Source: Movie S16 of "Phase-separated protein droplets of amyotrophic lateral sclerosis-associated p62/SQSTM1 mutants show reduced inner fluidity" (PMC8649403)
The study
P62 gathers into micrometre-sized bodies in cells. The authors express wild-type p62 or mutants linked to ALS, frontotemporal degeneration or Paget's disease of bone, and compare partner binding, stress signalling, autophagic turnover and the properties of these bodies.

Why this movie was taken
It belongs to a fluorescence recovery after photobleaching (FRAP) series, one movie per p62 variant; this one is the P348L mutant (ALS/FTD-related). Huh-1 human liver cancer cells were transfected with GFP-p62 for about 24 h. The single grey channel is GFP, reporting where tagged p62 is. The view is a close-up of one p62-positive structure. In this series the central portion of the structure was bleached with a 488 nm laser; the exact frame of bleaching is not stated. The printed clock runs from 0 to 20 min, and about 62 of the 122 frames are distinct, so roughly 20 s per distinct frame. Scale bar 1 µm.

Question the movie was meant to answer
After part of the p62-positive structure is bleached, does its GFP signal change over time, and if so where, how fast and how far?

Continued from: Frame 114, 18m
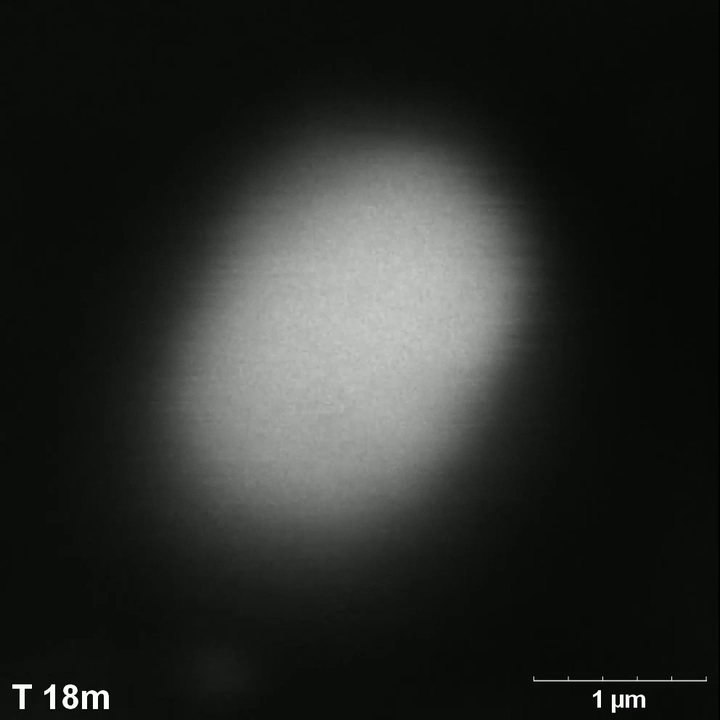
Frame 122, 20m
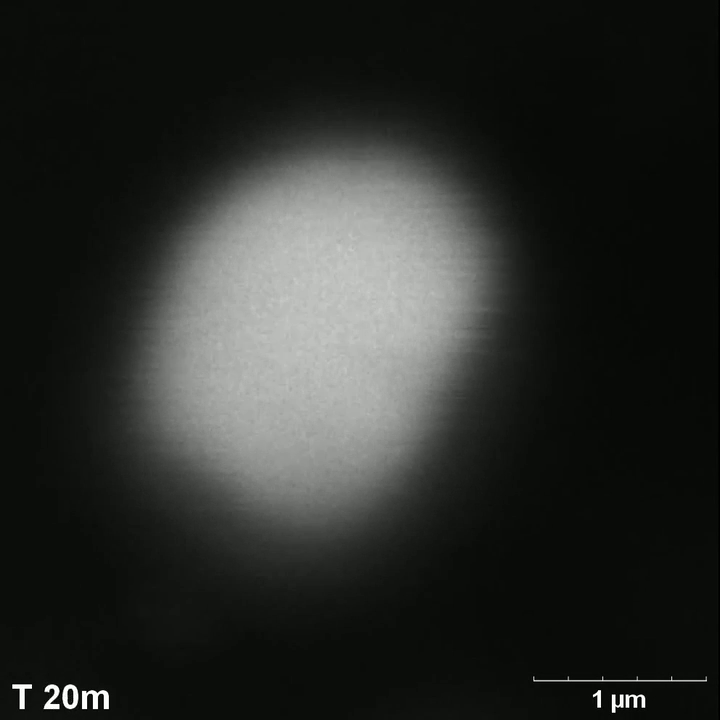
P348L p62 ends the movie evenly mixed, with no dark core returning as the body turns or refocuses once more. The core regained over half the shell's brightness within one to two minutes and nearly matched it by about eight, so most p62 here is exchangeable over minutes. This is slow next to free diffusion, as expected if PB1 and ubiquitin contacts repeatedly release and re-form. The middle ends at about four fifths of its starting brightness, inside a body that the bleach had dimmed as a whole. It is again about a fifth brighter than the zone near the rim, close to the pattern before bleaching, so little of the core appears permanently held, although a softer focus may exaggerate this. Shell and core both finish brighter than just after the bleach, so mixing within this plane cannot be the whole story; other depths or the cytosol probably supplied some p62.

The body's edge sharpens late in the interval while the faint patch fades at its blurred margin, consistent with a focal shift. The end nearer the patch tapers between two flattened, slightly hollowed flanks, so the body finishes non-spherical despite mobile p62 inside. Whether P348L alters this mobility can be judged only against wild-type bodies.

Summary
P62 is an autophagy receptor whose PB1 polymers and ubiquitin crosslinks are known from other work to build dense bodies [PMC5939046]. Here P348L p62 had gathered into one body about 2 µm across, evenly filled and brightest in its middle (0 min). Bleaching within about the first 20 s left a dark core a little under 1 µm wide inside a shell dimmed by about a third, without dismantling the body. Fluorescent p62 then refilled the core progressively, from about a fifth of the shell's brightness to nearly two thirds within one to two minutes, somewhat over four fifths by 4 min and about 95% by 8 min. The last trace of the core was gone by about 11 min, and no hole returned by 20 min. The shell brightened rather than dimmed meanwhile, so some p62 probably came from outside the imaged plane. Refilling was far slower than free diffusion, so p62 is probably held by contacts that repeatedly release and re-form. The body drifted and changed profile, probably by turning or refocusing, and ended non-spherical.

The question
Yes, the GFP signal changed: the bleached core regained brightness over minutes. The gap between core and shell halved in about 1.5 min and closed by about 11 min. The early frames, 4 min (shallow central dip), 8 min (almost even), and 15 and 20 min (no hole) show this. The movie clearly answers whether and where recovery occurred, and largely how fast. How far is less certain: the middle ends at about four fifths of its brightness before bleaching, but the whole body had been dimmed and focus varied. Relative to the rim, the middle regains most of its original excess only late in the movie, so a shell-matched core at 8 min was not yet full recovery. In the wild-type movie of this series, a hole of similar size halved its gap in about 1 min. That is somewhat faster, but one body of each kind, with different shapes and moving focus, cannot establish an effect of P348L.

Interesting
1. The signal of the whole section rose from about 65% of its starting value just after the bleach to nearly 90% by 8 min, with core and shell both brightening. Mixing within the plane cannot add signal, so unbleached p62 probably entered from other depths or the cytosol. Confidence is moderate, because the first rise came without sharper focus but later ones did not. Bleaching the whole body and imaging in 3D would separate cytosolic supply from internal mixing.

2. The body stayed elongated or angular, with dents that came and went, although p62 mixed within minutes. A viscoelastic scaffold could hold the shape while p62 exchanges, or membranes and cytoskeleton could press on it. I am confident of the irregular profiles but unsure of the cause. 3D imaging with ubiquitin, membrane or actin markers, and cytoskeletal disruption, would test this.

3. A faint neighbouring patch stayed a separate spot whenever it was visible, often within the body's blurred margin, so contact could not be judged. It dimmed with focus and around 14 min probably left the field. It could be a smaller body kept apart, for example by membrane, or one lying at another depth. Confidence is low. Volumetric imaging with LC3 and membrane markers would show whether the two touch, fuse or sit beside forming autophagosomes.

